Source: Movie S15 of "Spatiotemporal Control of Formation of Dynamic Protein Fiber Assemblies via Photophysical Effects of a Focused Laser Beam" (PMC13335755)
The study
The authors focus a continuous near-infrared laser (1064 nm) into solutions of purified tubulin, in some experiments with the motor protein kinesin and ATP, and test how the light affects the proteins. There are no cells.

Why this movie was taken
It belongs to the basic experiment with tubulin alone, without kinesin or ATP. The sample is a droplet of 20 µM porcine brain tubulin, a small part of it labelled with Alexa 488, in water-based buffer with GTP, at room temperature. The laser (1.0 W) is focused on the top surface of the droplet, where solution meets air. It is switched on at time 0 and off at 120 s. This is a single greyscale transmission panel; the fluorescent label is not shown. The regular vertical stripes appear to be the fringe artefact of the confocal microscope that the authors describe, not part of the sample. The printed clock, apparently min:s, runs from -00:30 to 04:26, about 4.5 s per frame if evenly spaced. No scale bar is visible in the frames supplied.

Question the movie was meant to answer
What, if anything, changes in the solution before, during and after laser irradiation, and where?

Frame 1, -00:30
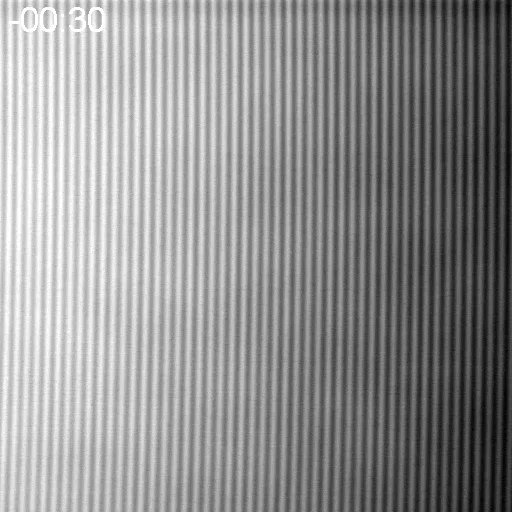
The system is purified tubulin: αβ-heterodimers about 8 nm long, dissolved at 20 µM with GTP under an air surface. GTP-bound dimers can join end to end and side by side into microtubules, and hydrolysis of that GTP after assembly makes the polymer prone to disassemble. In other work, starting new microtubules is the slow step, and it is strongly favoured by higher concentration and by warming toward 37 °C. At room temperature, 20 µM tubulin without seeds or stabilisers would probably remain mostly as dimers and small oligomers. Some protein has probably also adsorbed at the air–solution surface, as proteins commonly do.

The laser will be focused on that surface. Its light could draw dimers and clusters together by optical force, but at 1.0 W water absorption should also warm the focus, which could promote assembly, drive flow or denature protein. With no kinesin or ATP, motors cannot move or organise anything.

Now, 30 s before irradiation, the solution shows no resolvable aggregate, fibre or condensed patch; only the instrument's fringes and a smooth brightness gradient cross the field. Tubulin is therefore not gathered into large, strongly refracting structures, although dimers, a thin surface film or isolated microtubules could escape detection in this transmission view.

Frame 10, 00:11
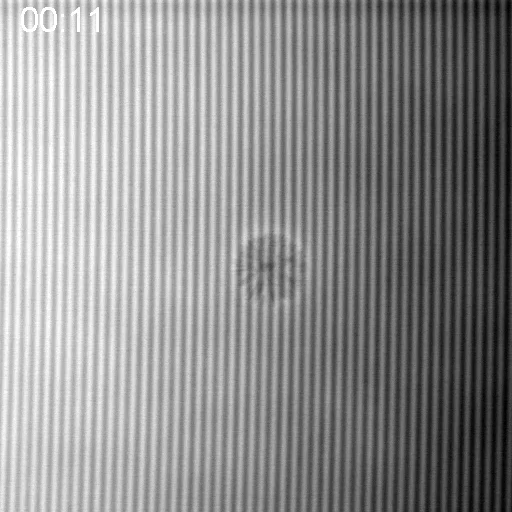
Tubulin is gathering into an assembly at the laser focus. The solution is featureless at 3 s before switch-on; by 1 s a faint dark speck already marks the focus, by 6 s it is a round patch with coarse, spoke-like texture, and by 11 s the patch is about 1.4 times wider, with sharper spokes around a dark centre. The onset and single site tie it to the laser. In the paper's fluorescence recording of apparently the same droplet, a labelled spot also appears at 1 s and spreads with the patch, so the material contains tubulin.

Optical force probably concentrates dimers, oligomers and surface-adsorbed tubulin. Warming may help by flow or by favouring polymerisation: 1064 nm traps have been reported to warm water by roughly 1 to 4 °C per 100 mW (PMC5700206), so at 1.0 W heating could be tens of degrees if it scales and most light reaches the sample. Outward growth beyond a tight focus needs more than simple trapping at a point.

The spokes could be radiating microtubule bundles, but heat-aggregated protein or a wrinkled surface film could look similar. Without motors, any radial order must come from assembly, light or flow.

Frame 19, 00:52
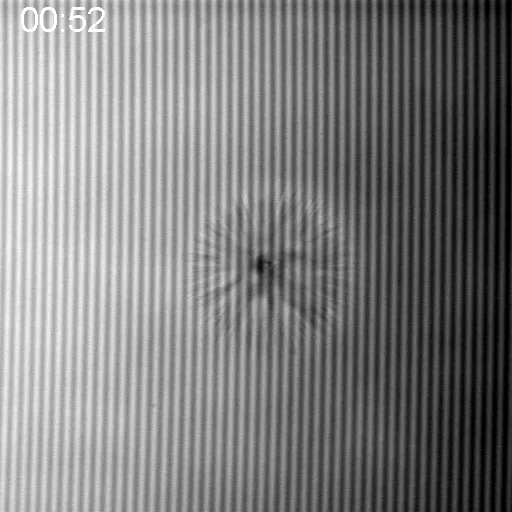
The tubulin assembly keeps enlarging under the beam, though its edge advances more slowly. Its diameter grows about 2.3-fold between 11 and 52 s, most quickly before about 24 s, while its area rises roughly in proportion to time. This would fit a steady supply of tubulin spreading through a thin surface layer, or growth limited by diffusion.

Several coarse spokes keep their direction as they reach farther out, so the material is probably cross-linked or gel-like rather than freely mixing. Many finer spokes now fringe the rim, as expected if bundles lengthen and new ones start between them, although radial wrinkles in a stretched protein film remain possible. The compact centre darkens strongly. Dense packing is unlikely to be the main cause, because the companion fluorescence recording shows the labelled tubulin as a nearly flat disc, only about 1.2 times brighter at the focus; refraction by a local change in shape or temperature fits better.

Tubulin may join at the rim, or new material at the focus may push older material outward; at this stage the two are not separated.

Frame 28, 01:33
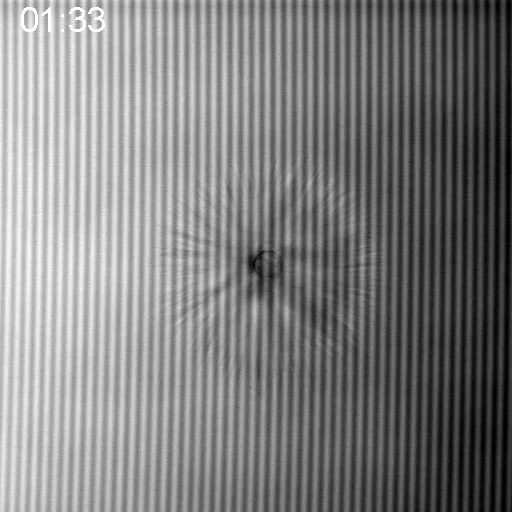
The tubulin assembly is still spreading under the beam while a second, sharply bounded body forms at its centre. The outer diameter grows about 1.3-fold, so area still rises roughly with elapsed time: tubulin supply or spreading has not visibly saturated. The coarse spokes keep their directions, and texture well inside the rim drifts outward by less than the rim advances. The network is therefore probably carried or stretched outward while its edge also gains material. Fine spokes remain clearest at the advancing rim, while the zone inside looks smoother, perhaps because older bundles or film have merged and filled in.

The dark centre has opened into a circular, thin-edged body, incomplete at first, clearly outlined by about 79 s and still enlarging at 93 s. In the companion fluorescence recording, labelled tubulin at this site is only about 1.1 times brighter than just around it, so the body is neither a strongly concentrated protein drop nor a hole through the labelled layer. A dent or bulge of the warmed surface, a bubble or hot zone lying beside the layer, or a small thickening would fit better.

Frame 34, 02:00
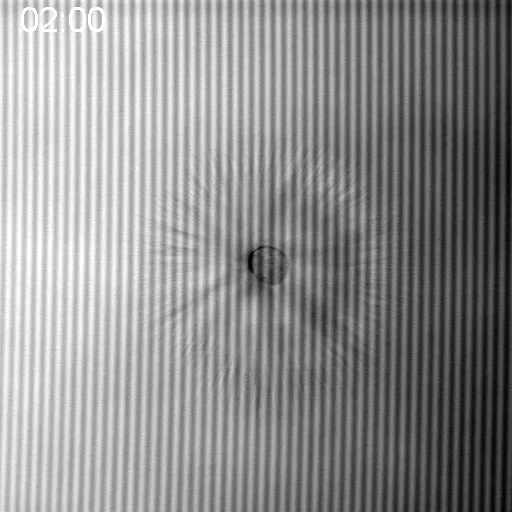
The tubulin assembly and its central body both keep growing steadily to the end of irradiation, so neither process has visibly exhausted its supply. The outer network widens about 1.2-fold, and its area at least keeps pace with elapsed time, as continued recruitment or spreading would give. Fine spokes still mark the advancing rim. Texture well inside moves outward too, by roughly half the distance the rim advances, although long radial spokes make such motion hard to measure exactly. This tentatively favours a mixed process: the existing network is pushed or stretched outward, while tubulin also joins near its edge.

The central body gains about 1.3-fold in diameter and stays almost circular with a now complete edge. Roundness suggests surface tension or even spreading from the focus. Labelled tubulin is barely enriched there in the companion fluorescence recording, about 1.1 times its surroundings, so a dense protein drop or coagulum is unlikely; a deformed surface, a bubble beside the layer or a locally heated zone remains possible. The laser is only now switching off, so this frame cannot show whether either structure needs light to persist.

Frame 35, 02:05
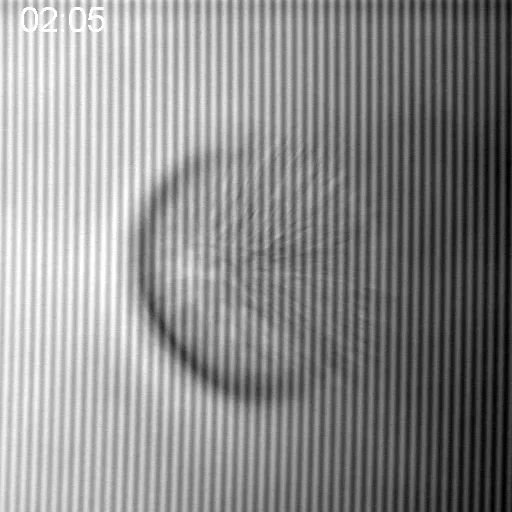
The assembly reorganises abruptly within 5 s of losing the beam: one side of the tubulin sheet begins to leave the plane. A broad dark arc now follows the former rim on that side, and the fine spokes there are lost, while spokes on the opposite side survive and become visible through the former centre. In the companion fluorescence recording the labelled disc dims and loses its edge on the same side. If that recording is optically sectioned, as expected of a confocal microscope, the sheet is probably tipping or curling away from focus there, and the arc is its defocused edge. Release of stress from light, heat or flow could drive this.

The round central body disappears completely, so it probably needed light or heat, unless it has only moved out of focus. This fits a surface deformation or hot zone better than a stable coagulum.

The spoked material survives, so continuous optical force is not needed to hold it together for these few seconds. Whether any microtubules are disassembling cannot be told from this, and the change is probably mainly mechanical.

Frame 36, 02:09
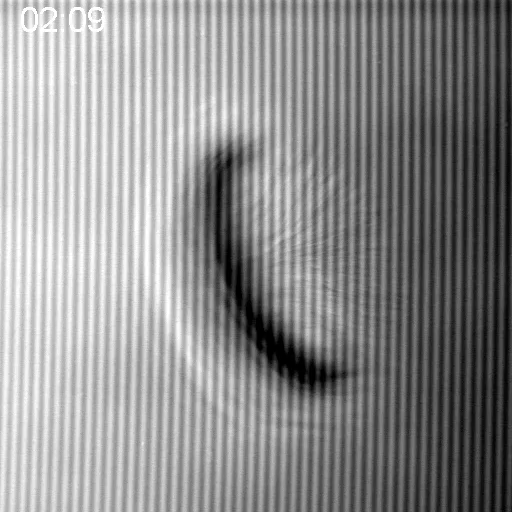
The tubulin sheet folds or tips lopsidedly, more than 5 s after light-off. The dark arc has swept inward by about a third of the sheet's former width in one 4.5 s step, becoming flatter, broader and much darker. It is therefore a moving edge, and no spokes are resolved where the sheet used to lie behind it. The surviving spokes stay on the far side and still point roughly from the old focus.

In the companion fluorescence recording only a crescent at that far side is bright, well away from the dark front. With optical sectioning, this means the far side lies near focus while the sheet slopes away toward the front. A film curling under, folding or being peeled from the surface on one side would give this; a steepened liquid surface could add to the darkness.

Laser heat at this small scale should largely dissipate well within a second (PMC5700206 models milliseconds), so stored elastic stress, uneven surface tension or slow flow probably drives the continuing motion. The spokes' contrast is weak, but tilt or defocus could cause that as readily as microtubule disassembly.

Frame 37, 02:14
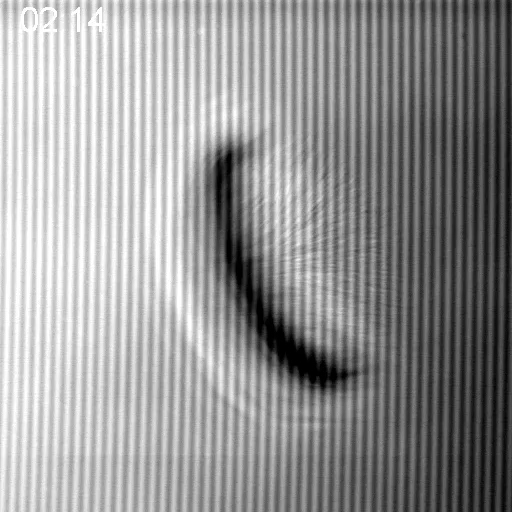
The tubulin sheet is still relaxing 14 s after light-off, but much more slowly. The dark front creeps only a little farther into the former patch, mostly along its middle and lower stretch, while its upper end barely moves. The bright band outside it shifts the same way. This paired motion fits light bent by a sloping sheet, fold or surface better than a simple band of absorbing protein. The slowing is what viscous or elastic relaxation would give as stored stress runs down, and the nearly stationary end may be where the film is held.

The spokes stand out more clearly than at 02:09, in an ordered fan reaching the far rim and still spreading from near the old focus. Their earlier faintness was therefore probably tilt or defocus, and there is no sign of rapid, wholesale loss of the assembly. The fan's persistence without light fits a cross-linked tubulin film or network, but cannot tell microtubule bundles from wrinkles or denatured protein.

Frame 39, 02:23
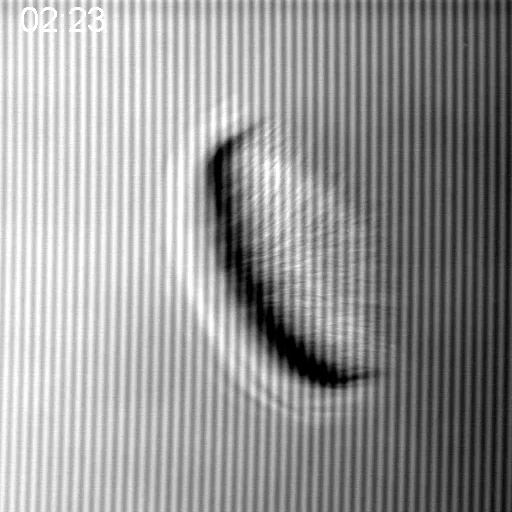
The tubulin sheet persists 23 s after light-off while its height or tilt keeps changing. The dark front no longer advances: its middle stays almost in place, its upper part backs slightly outward, and both tips lengthen around the spoked material. The bright band outside it draws in, as a defocused edge does when it approaches focus. In the companion fluorescence recording the brightest band moves from the far half of the sheet most of the way to this front between 02:14 and 02:23. Both movies therefore fit a sloping sheet whose in-focus zone is shifting toward the front, by slow sinking, levelling or focus drift, rather than an edge becoming steeper.

The spokes now reach the front's inner edge and run more nearly parallel, while the patch's opposite upper margin looks pulled in and straighter. Realignment of a relaxing, connected sheet could contribute, as could seeing another part of it in focus. Loss of contrast at the far margin fits its departure from focus; local disassembly is not needed to explain it.

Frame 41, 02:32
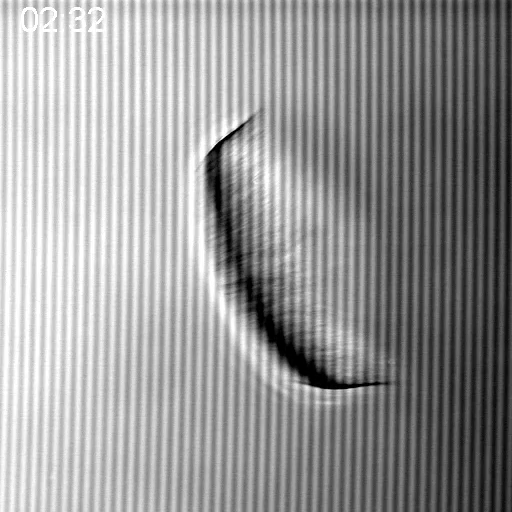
The tubulin sheet is still settling 32 s after light-off, slowly and without collapsing. The middle of its dark border keeps its place but narrows, as does the bright halo outside it, while both ends reach slightly farther outward. The ends sharpen into thin, crease-like lines, and the upper end meets the border at an angular corner. Such sharp bends suggest a thin sheet stiff enough to fold, which a simple liquid drop would not do.

Fine spokes now run across the dark border almost to its outer edge, so the border is more likely a steep or folded part of the same sheet than a separate rim. In the companion fluorescence recording the brightest band has moved close to the border by this time.

On the opposite side, the spokes fade progressively, leaving a smooth glow along the middle and upper margin. Since detail sharpens at one side as it fades at the other, a sloping sheet passing through focus is the simplest explanation, as the sheet sinks or levels or focus drifts. Local microtubule disassembly remains possible there, but the surviving spokes argue against rapid, general loss.

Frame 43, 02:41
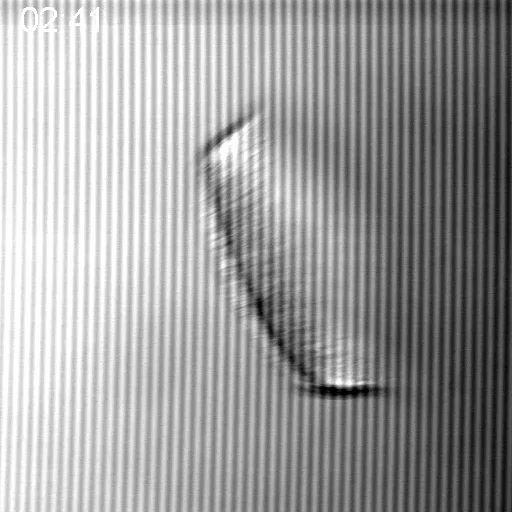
The tubulin sheet keeps its fine structure 41 s after light-off, while its border comes into focus. The dark border thins and straightens between its two corners, its outer halo almost disappears, and parallel spokes cross it and show faintly beyond. In the companion fluorescence recording the brightest band now lies on this border. Tubulin is therefore plentiful there, as expected where a sheet bends steeply or folds back and is seen nearly edge-on; being in focus also brightens it.

The end creases shift only a few per cent of the sheet's length but blur and, especially the lower one, now carry a bright band on their inner side instead of outside. This reversal is what a refracting fold gives as it passes through focus, so the sheet is probably shifting vertically, perhaps as the droplet surface relaxes or evaporates, unless focus itself drifts.

The border's lost darkness therefore does not mean lost tubulin. The surviving spokes argue against rapid disassembly, though slow loss or denatured protein cannot be excluded.

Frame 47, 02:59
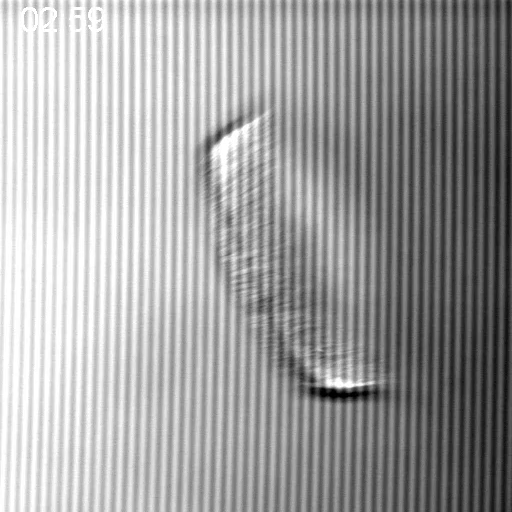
The tubulin sheet still holds together 59 s after light-off, with little further change in outline. The dark line between the two corners breaks up gradually, fading in its upper part first and persisting longest near the lower corner. It leaves a continuous band of fine spokes in almost the same place. The tubulin has not retreated or dissolved there: in the companion fluorescence recording the bright band along the border stays almost in position and loses only about 4% of its peak brightness. A bend passing through focus would erase the dark line this way; some flattening of the sheet could do so too.

The end creases survive, somewhat broader, so they are probably real folds or held edges. They run roughly along the neighbouring spokes, perhaps because the sheet folds more easily between bundles or pleats than across them.

Unstabilised microtubules can shrink within a minute once their GTP cap is lost. The spokes' persistence suggests bundling or continued GTP-supported stability if they are microtubules, but denatured protein or film wrinkles would last as easily.

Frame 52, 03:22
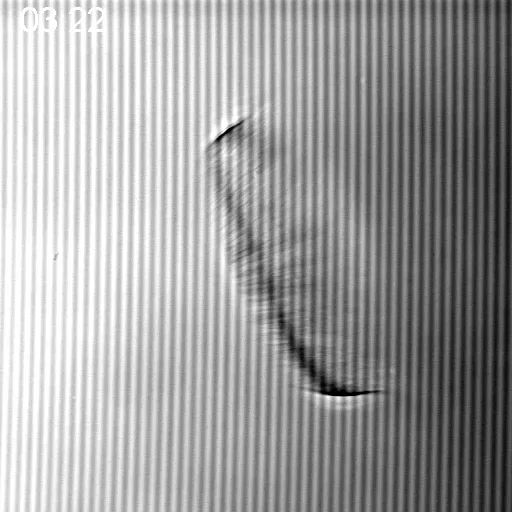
The tubulin sheet has almost stopped relaxing by about 80 s after light-off. For most of this interval its outline, spokes and end creases barely change, apart from a very slow outward creep of the lower crease and slightly more dark contrast along the lower border. Then, within one 4.5 s step, both creases sharpen into thin dark lines, their bright inner bands vanish and a dark line returns along the border, while the corners stay in place. Such a simultaneous change without displacement is best explained by a focus shift, probably refocusing, rather than new assembly or contraction; a sudden small drop in the surface is less likely.

The border's bend is therefore still present, and its earlier fading was at least partly focus. The narrow creases support real folds or edges in a thin sheet.

Fine spokes still cross the border and fan inward, so the tubulin material outlasts the laser by over a minute. This favours a stable bundled, cross-linked or denatured network over rapidly disassembling single microtubules, without identifying which.

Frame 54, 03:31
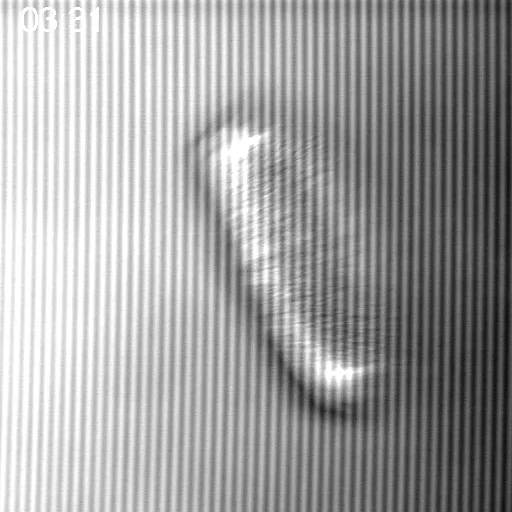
The tubulin sheet probably does not change its structure here; focusing at a different height brings more of it into view, 91 s after light-off. The border and both creases start reversing contrast within the first 4.5 s. By 03:31 they have become broad bright bands with a dark outer halo, the opposite of the dark border and bright halo at 02:14. A refracting bend gives this reversal when focus crosses it. The abruptness suggests refocusing, though a sudden shift of the droplet surface would look the same.

Fine, closely spaced spokes now appear well inside the border, so ordered tubulin material lies there too. They run nearly parallel, whereas the fan seen at 02:14 to 02:18 spread over a much wider range of directions from the old focus. They may therefore belong to another height or layer of the bent sheet, or the sheet may have realigned in the meantime; it is not certain that they are the spokes that had faded by 02:32. Their regular order fits microtubule bundles or periodic wrinkles in a protein film; persistence alone cannot separate these.

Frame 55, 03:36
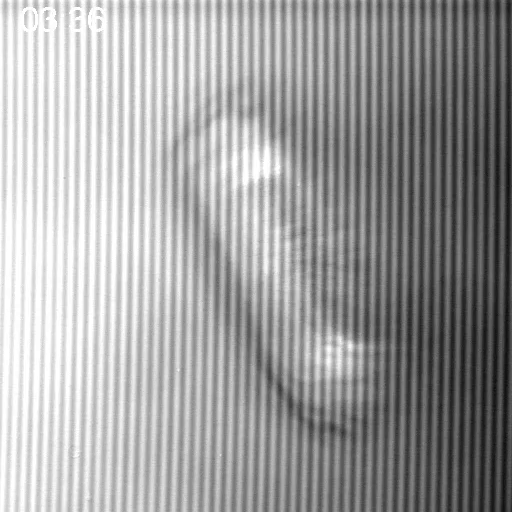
The tubulin sheet probably keeps its shape here while focus moves farther from it, 96 s after light-off. Within one 4.5 s step its fine spokes blur away except for faint traces in the middle. Meanwhile the dark halo spreads outward, and the bright patches at the two ends shift inward toward each other. Disassembly could remove spokes, but it would not readily produce these opposite shifts. A sloping border that bends transmitted light inward would do so as focus moves away.

Small specks outside the sheet sharpen at the same time. A change in droplet height alone would not readily explain that, so I now favour refocusing of the microscope more firmly over the sudden surface shift I left open at 03:31.

The strong deflection around the border and both ends means the tubulin film or the liquid surface beneath it still has a curved relief. This plane cannot show whether the spokes themselves have changed; a return to the earlier focus would test that.

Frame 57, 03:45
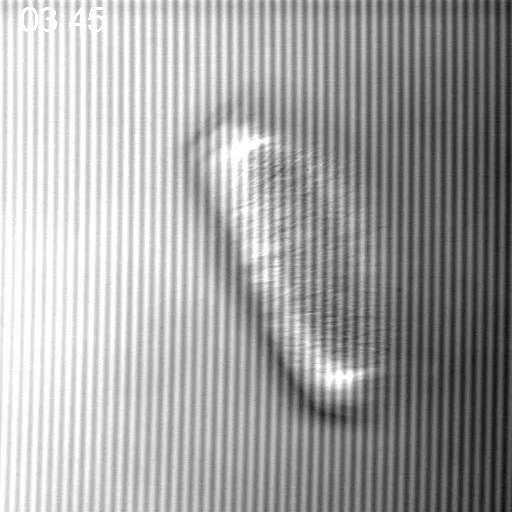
The tubulin sheet has kept its ordered structure through the blurred interval, 105 s after light-off. Its spokes vanish completely at 03:40, then return together within one 4.5 s step, while the dark halo and the bright patches at both ends draw back toward the border and creases. This is the return of focus that I suggested as a test at 03:36. Disassembly followed by regrowth is very unlikely, because new microtubules would have to nucleate and lengthen across the whole sheet within seconds and restore the same order.

Fine, closely spaced spokes now fill most of the area between the two end creases, tilted near the upper end and more nearly level near the lower one. The sheet therefore retains a gentle fan, probably inherited from its radial growth. Such long-lived order fits bundled or cross-linked microtubules, but a pleated or heat-denatured tubulin film would also keep it. Slow loss of individual filaments would not be visible here.

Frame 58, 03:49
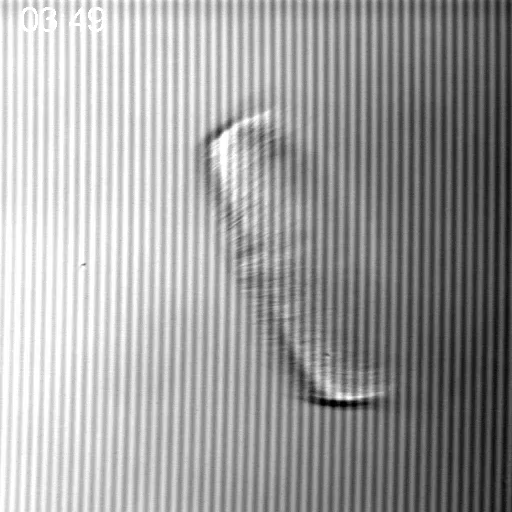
The tubulin sheet probably stays unchanged here, 109 s after light-off, while focus moves back to the height of its border. Within one 4.5 s step, the bright patches at both ends draw outward and narrow onto the creases, each now a thin bright line with a dark outer edge. The broad halo along the middle of the border collapses, leaving a narrow band of fine spokes. A speck outside the sheet sharpens too, as refocusing would produce.

Spokes that filled the interior at 03:45 fade as those along the border sharpen. Selective disassembly inside is unlikely, because this exchange follows focus; the sheet more probably curves or slopes between the two heights. The border again resembles its state at 02:59, so its relief has changed little in 50 s.

The spokes cross the border and keep their fan. Microtubule bundles could do this, as could pleats in a protein film compressed along its edge.

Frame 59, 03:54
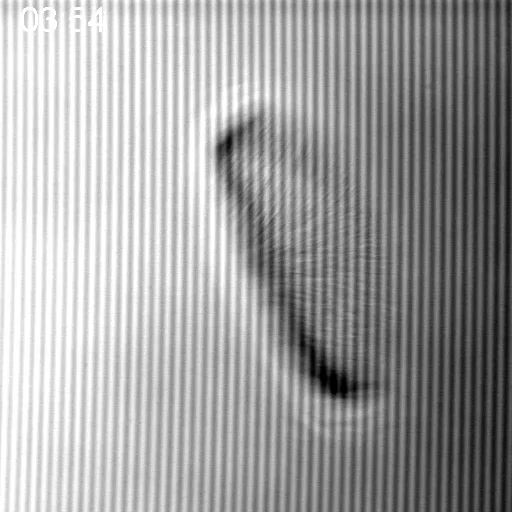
The tubulin sheet probably keeps its shape 114 s after light-off, while focus crosses to the other side of its border. Within one 4.5 s step the border and both end creases turn from bright lines with dark outer edges into dark bands with a bright halo, the polarity seen at 02:14. Specks blur at the same time, fitting refocusing better than new protein condensing there.

Fine spokes appear inside the border and fan toward the former far rim, spreading much as the radial spokes did from the laser focus and as the fan did at 02:14. That part of the sheet has not visibly disassembled in almost two minutes without light. These spokes differ in direction from the nearly parallel set at 03:45, and the two fine patterns do not match, even with contrast reversed. They are therefore probably different spokes at different heights, one on each side of the border's focus. A sheet folded back on itself along the border would give two such layers; a strongly curved single sheet remains possible.

The lasting fan fits stable bundled microtubules or a set protein film, without distinguishing them.

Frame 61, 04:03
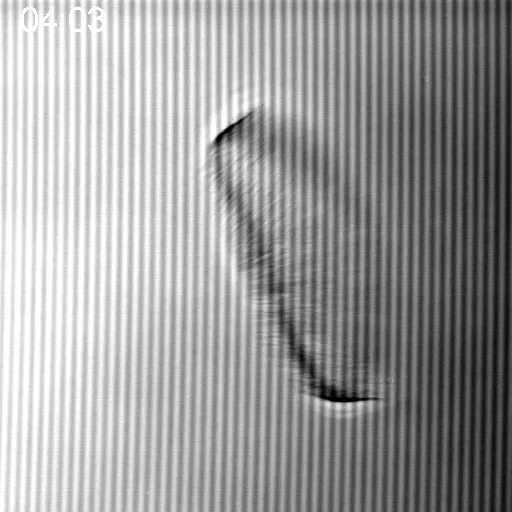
The tubulin sheet probably keeps its structure here, and by 123 s after light-off it has lasted without the laser for as long as it was irradiated. Its border and creases first broaden as focus drifts a little farther away. Within the next 4.5 s step both creases sharpen into thin dark lines and the border narrows to a broken dark line between almost unchanged corners. This nearly repeats the 03:22 view. Over those 40 s the lower crease has moved outward and the middle of the border inward by only a few per cent of the sheet's length, so any remaining relaxation is a slow creep, part of which may be drift.

Spokes now cross the border clearly and extend just beyond it, while the interior fan fades. The fan therefore probably lies at a different height from the border, as in a folded or sloping sheet, although thicker or steeper spokes at the border could also explain the difference.

The repeatable spoke pattern argues against rapid disassembly, but slow loss of single microtubules would go unseen, and bundles and a pleated, denatured film remain equally possible on this evidence.

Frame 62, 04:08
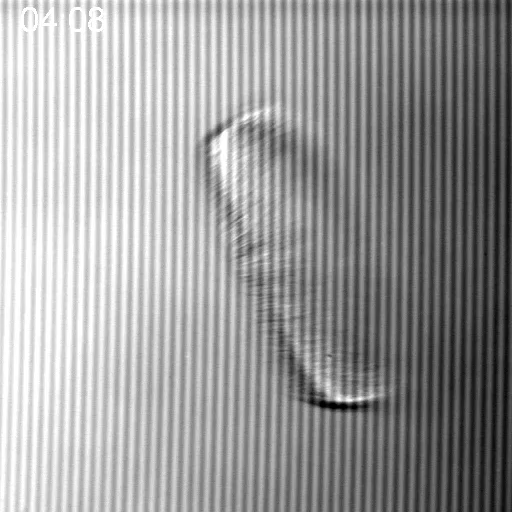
The tubulin sheet probably keeps its structure here, 128 s after light-off, while focus crosses its border once more. Within one 4.5 s step both creases switch from thin dark lines to bright bands with a dark outer edge, much as at 02:41 and 02:59. Specks beyond the lower end vanish as another sharpens within the sheet, which fits a change of focal height better than any gain or loss of protein.

The reversal is strong at both ends but weak along the middle, where the broken dark line gives way to a band of fine spokes. The sheet or liquid surface is therefore probably bent most steeply at its ends.

Spokes near the lower end now show together with those crossing the border, so the height difference I favoured at 04:03 must be small there. Their persistent fan again argues against wholesale disassembly, but still fits either bundled microtubules or a pleated, denatured film.

